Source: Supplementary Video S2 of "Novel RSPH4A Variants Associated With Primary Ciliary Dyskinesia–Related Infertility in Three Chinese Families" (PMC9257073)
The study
The authors sequence three unrelated Chinese families with primary ciliary dyskinesia, find variants in RSPH4A, a gene for a radial spoke head component of motile cilia, and examine the patients' nasal cilia and sperm. Patient 3 is a 45-year-old woman, homozygous for the frame-shift variant c.351dupT, p.(Pro118Serfs*2).

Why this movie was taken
It is part of the high-speed video microscopy of living nasal brush biopsy samples, suspended in Medium 199 at room temperature. It is a single greyscale panel of unlabelled ciliated epithelium, with no fluorescent marker, taken with a x40 objective. Recording was at 500 frames per second, for review at 50 frames per second; many frames in this file are repeats. Strips were filmed from the side or from above; which view this is is not stated. No clock or scale bar is visible in the two frames checked.

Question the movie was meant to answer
Do the nasal cilia of this patient move, and if so, with what beating pattern?

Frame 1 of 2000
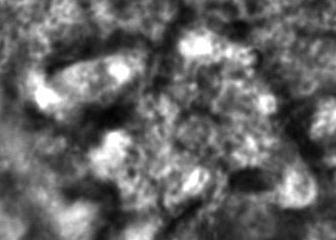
The nasal epithelium is a clump of living cells held in culture medium, and a single frame cannot tell whether its cilia are beating. Speckled, rounded cell bodies or cell surfaces lie crowded together with dark clefts between them, consistent with a view onto the apical face, though no clean ciliated edge settles this. Short, curved, thread-like streaks in the close-up may be cilia seen obliquely; the brightest bodies could be rounded-up cells, mucus or debris, since contrast here comes only from refraction and focus.

In healthy airway, each multiciliated cell carries a couple of hundred 9+2 cilia. Dynein arms, powered by ATP, slide the outer microtubule doublets, while radial spokes relay signals between the central pair and the dyneins, so that sliding becomes a planar forward stroke and recovery stroke that propels mucus. RSPH4A helps build the spoke head. If this is patient 3, the early frame-shift on both alleles probably leaves little or no working protein. In other RSPH4A patients, the dyneins remain but the central pair is often unstable, and cilia beat stiffly or in a circle. The recording therefore asks whether these cilia are still, stiff, rotating or beating normally.

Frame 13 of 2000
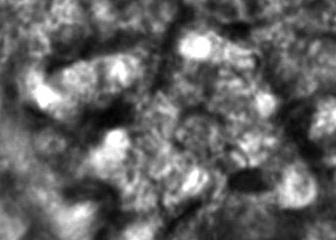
The cilia appear to be moving: fine thread-like streaks over the cell faces change direction while the cell bodies and the clefts between them stay in place. Beside the central dark patch, a slanted, curved streak swings more upright and then is lost, and the threads next to the bright rounded body rearrange. The elongated neighbouring cell changes texture inside an almost fixed outline. Drift of the clump would have carried everything together; jiggling granules or mucus carried by nearby cilia could still explain some of it. Shifting threads across whole cell faces support the view from above.

If these are beating cilia, their dyneins are still using ATP to slide doublets, which fits other RSPH4A patients, whose dynein arms remain without normal spoke heads. Twelve frames cover at most about 24 ms if none were dropped, probably only part of a beat at room temperature, so a rotating, stiff or normal planar stroke cannot yet be distinguished.

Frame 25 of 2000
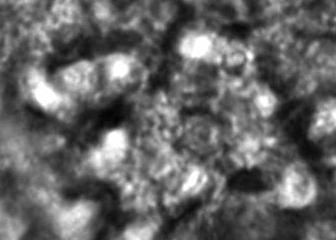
The cilia keep moving over cells that stay put, and their apparent shape now changes from lines to dots. On the cell face beside the central dark patch, the slanted threads seen at the start have broken up into small bright points, while the clefts and bright rounded bodies hold their positions. The simplest reading is that shafts lying across the view have tilted toward or away from the viewer, so each is seen nearly end-on. Beside the bright rounded body, a small dark-rimmed body slides inward by most of its own width and comes to look like a ring. It moves as one piece, so it is more likely a bleb, vesicle or mucus droplet pushed by cilia than a bent shaft, though overlapping cilia could look similar.

Sustained rearrangement strengthens the case that the dyneins are active. It does not identify the waveform: a planar stroke also foreshortens midway, whereas rotation would carry a tip around a closed path. No tip can yet be followed through such a circuit, and twenty-four frames probably remain less than one beat.

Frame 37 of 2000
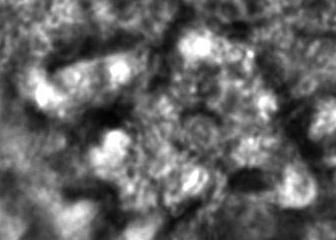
Cilia on the central cells are still moving, and in one place a shaft may have turned toward the viewer. On the darker face below the bright rounded body, short parallel threads give way to a bright point, which then stays put, as if a cilium had tilted and paused. A granule coming into focus could look the same. The ring's dark rim beside the rounded body softens, and faint upright threads appear in the cleft facing the elongated cell, perhaps cilia reaching over its edge. The cell bodies hold position, while the ring-like cell beyond the dark patch barely changes, so the visible motion is uneven across the clump.

The point holds for several frames while its neighbours go on changing, so the pause is not simply a repeated frame; a shaft at the turning point of a dynein-driven bend would dwell in this way. The point traces no circle, and no shaft completes a forward and return stroke, so activity is supported but neither rotation nor stiff beating is established.

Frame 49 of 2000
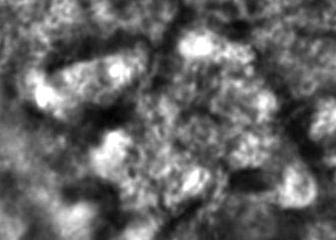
The cilia come round to where they began: the threads on the face beside the central dark patch, the frayed crescent and the darker face below the bright rounded body now closely resemble their arrangement in the first frame. Halfway through they looked quite different, so about 48 frames make one full round of beating, nominally 96 ms at most. That reversal and return is what alternating dynein activity on opposite sides of an axoneme would give, and drifting mucus or a one-way focus change would not.

Within this last quarter, the smooth dark crescent bordering the rounded cell face frays and is partly replaced by short slanted threads, while the texture inside breaks into speckle. Since the crescent was also frayed at the start, this is probably a phase of the beat. The point that had stayed on the darker face fades among threads, as if a tilted shaft were lying down again, though nothing shows it is the same cilium. The bright bodies and the ring-like cell beyond the dark patch stay put and equally sharp. No tip traces a circle, so stiff, rotating and planar beating all remain possible.

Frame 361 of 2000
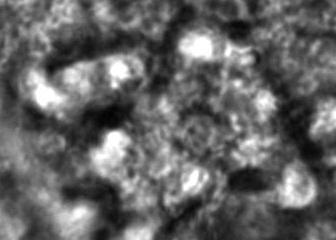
The cilia keep a steady rhythm: after another round of change, the threads and bright points over several central cells return almost to the arrangement they had 48 frames before. Beside the bright rounded body, the dark-rimmed body slides inward by most of its own width, dwells at its inner turning point while threads on neighbouring faces keep shifting, then slides back out along nearly the same straight line. It is probably a bleb or droplet carried back and forth by cilia around it. On the rounded cell face, the dark crescent is distinct again, so its fraying was reversible and moving cilia explain it better than drifting mucus.

A repeating cycle in cells that have not moved means dynein sliding is switching on and off in turn around the axoneme, probably even without normal spoke heads if this is patient 3. One cycle takes about 48 frames, nominally 10 Hz, but repeated frames make that unreliable. The carried body shows a to-and-fro push rather than a circuit at this place, but it is not a cilium, so it does not show the stroke itself.

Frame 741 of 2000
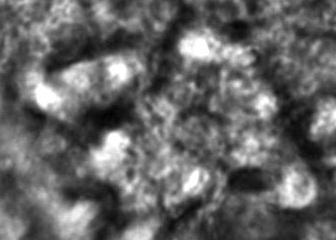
The cilia are still beating in place, and the working state of the epithelium has not visibly changed. The same central cells stay active, the clefts and bright bodies have not moved, and one round of motion still takes about 48 frames. A steady period suggests ATP supply and dynein switching are holding up, although repeated frames make the real time per beat uncertain.

One probable shaft can now be followed at the edge of the darker face below the bright rounded body. A short upright thread fades and stays lost for part of the cycle, then returns, lengthens into a curve, and shortens again. It seems to bend and tilt in and out of view rather than swing across the face, so it is probably not completely rigid, though a flexing cell border could look similar.

Its tip still traces no clear circle. In other RSPH4A patients the beat is slower on average, but its frequency overlaps the healthy range while the waveform is faulty (PMC11011699), so this steady rhythm does not show that the stroke is effective.

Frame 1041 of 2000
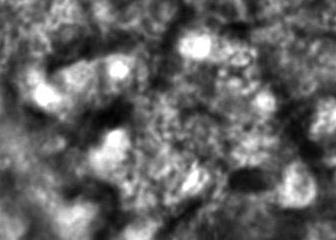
Cilia still beat over the same central cells in about the same 48-frame rhythm, but the motion they impart beside the bright rounded body has dwindled. The dark-rimmed body there slid about two-thirds of its own width each round until roughly frame 850; its excursion then shrank, and by about frame 1000 it only trembles over a fifth of its width. The cell faces nearby beat as strongly as before, so dyneins have not failed across the tissue. Either the cilia touching this body now move less or along another path, or the body has shifted out of their reach.

Within a cycle, a thread at the end of the dark crescent appears slanted, lengthens and seems to turn upright, then is lost within about a third of the round, as if a shaft crossed the view and then tilted away. The crescent is sharp around the same time and later softens, so neighbouring cilia may move together, though one cell surface flexing could also do this.

The dark-rimmed body keeps a closed outline through this cycle, merely rounding and flattening, which fits a bleb, vesicle or mucus droplet nudged by cilia.

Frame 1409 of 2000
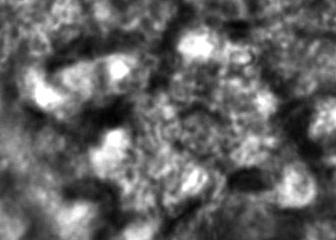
The cilia are still beating, and neighbouring cells are now keeping slightly different time. Several central faces have quickened to about 44–45 frames per round, while cells on the side of the dark-rimmed body take about 47–50. Cells that differ this much slip steadily out of step, so each probably sets its own dynein rhythm and the fluid between them couples them only weakly. The return after one round is close but not exact: a bright point at the end of the dark crescent is much dimmer, as expected of living cilia rather than looped footage. The dark-rimmed body, which had almost stopped, slides more widely again, so whatever held it still was local and reversible.

On the cell beside the central dark patch, bright points give way to several slanted, nearly parallel threads midway through the round, then points return. Neighbouring shafts on this one face probably lie down and tilt up together. The pattern as a whole drifts around a loop in one constant direction there, which hints at rotary beating but could also come from a sideways recovery stroke. No single tip path is resolved, so rotary, stiff and planar strokes remain open.

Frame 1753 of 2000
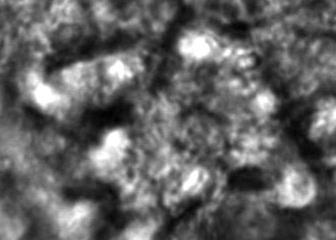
The cilia keep beating over the same central cells, so dynein switching probably still has enough ATP. The pattern only partly recurs after 48 frames, because central faces still take about 44–45 frames per round while the dark-rimmed body now takes about 52. The crescent's frayed look is a phase of the beat, not a decline.

On the rounded cell face, a thread at the crescent's end goes from slanted to upright and is followed by a short bar further in, which brightens and fades without sliding sideways. That probably means different shafts tilting into view one after another, as in a slight phase lag between neighbours, though a surface rippling through focus could look similar.

The dark-rimmed body has regained most of its travel. It opens into an arch near its inner position and looks like a small oval for much of the outer half of the round. A pushed droplet still fits, but so might overlapping cilia. No tip path is visible, so the stroke's shape remains unresolved.

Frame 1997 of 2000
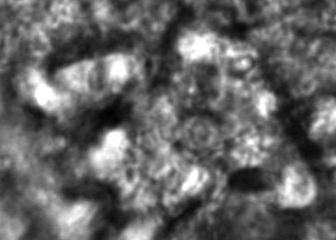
The cilia are still beating over the same central cells at the end, but the cells are not keeping common time. Central faces take about 44 frames per round, while the dark-rimmed body and the cells on its side take about 50–51. Frames 1949 and 1997, one round apart, nearly match; frame 1753 shows a different combination, because 244 frames is about five and a half rounds for the faster cells but not quite five for the slower ones. Such slippage means neighbouring cells are at most weakly coupled, and mucus transport normally relies on better coordination.

The clearest probable shaft borders the darker face below the bright rounded body. It fades, stays lost, then returns quickly as a long thread with its lower end hooked toward the dark crescent, without sweeping sideways. That fits a shaft bending and tilting out of focus; the quick return and slower fade hint at unequal strokes, but a flexing cell border could mimic this. Bright points on the same face mostly share its phase, suggesting coordination within one cell.

So the cilia move, presumably with active dyneins. With no tip path resolved, the movie does not establish rotary, stiff or normal beating, or mucus transport.

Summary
The nasal cells carry motile cilia in which ATP-driven dyneins slide microtubule doublets and bend the shaft. Radial spokes normally help shape that bending, and RSPH4A helps build their heads. Here threads and bright points shift within the first 13 frames over cell bodies that stay put, and by frame 49 the central pattern has come back close to its start. Beating then continues to the end, about 40 rounds of 44–51 frames, nominally 10–11 Hz, though repeated frames make real times uncertain.

Neighbouring cells do not keep one rhythm. From about frame 1150 several central faces run at 44–45 frames per round, while the dark-rimmed body beside the bright rounded body and the cells on its side take mostly 47–52. They slip out of step, which explains why frames 1753 and 1997 look so different.

The dark-rimmed body slides back and forth along a nearly straight line, at first over most of its own width. Its travel shrinks from about frame 850, is smallest near 1000–1150, and partly recovers by about 1500, while nearby faces keep beating at full strength.

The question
Partly answered. The cilia very probably move: threads rearrange by half a round (frame 25), return (frame 49), and go on cycling to the end. This is not an immotile epithelium, although individual still cilia could be hidden.

The beating pattern is only hinted at. In other patients with radial spoke head defects, cilia seen from above circle instead of beating in a plane (PMC11011699, PMC4049301). No tip here is followed through a circle or a forward and return stroke. Averaged local motion is mostly to and fro over the field, as in the recording presumed to be the healthy control. One face, beside the central dark patch, differs: its motion loops in one constant direction throughout, more roundly than any comparable area of that control. The companion Video S1 loops in one direction over most of its field. So rotary beating may be present on part of this sample but is not shown to be general. A sideways recovery stroke can also give a narrow loop, and which file belongs to which person is unproven.

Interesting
First, motion of the dark-rimmed body fades and recovers while its neighbours continue. Cilia there may pause or change path, or a droplet may drift out of their reach. I am confident of the local change, but not of its cause. Filming at several focal depths, with tracer beads, would separate these.

Second, neighbouring cells differ in beat length by about a tenth. Each cell probably sets its own pace, with weak coupling through the fluid. The presumed control also has several local rhythms, so this need not reflect the gene; room temperature and brushing could contribute. Recordings of unique frames from patient and control cells at body temperature would test it, with immunostaining for RSPH4A; restoring the gene in cultured cells would test cause.

Third, activity is patchy: the central cells oscillate, while the ring-like cell beyond the dark patch barely changes. It may lack cilia, carry still ones, or lie at another depth; I cannot tell. Mapping beat frequency and direction, then staining the same cells for acetylated tubulin, would show which and would reveal whether the looping face is an exception.

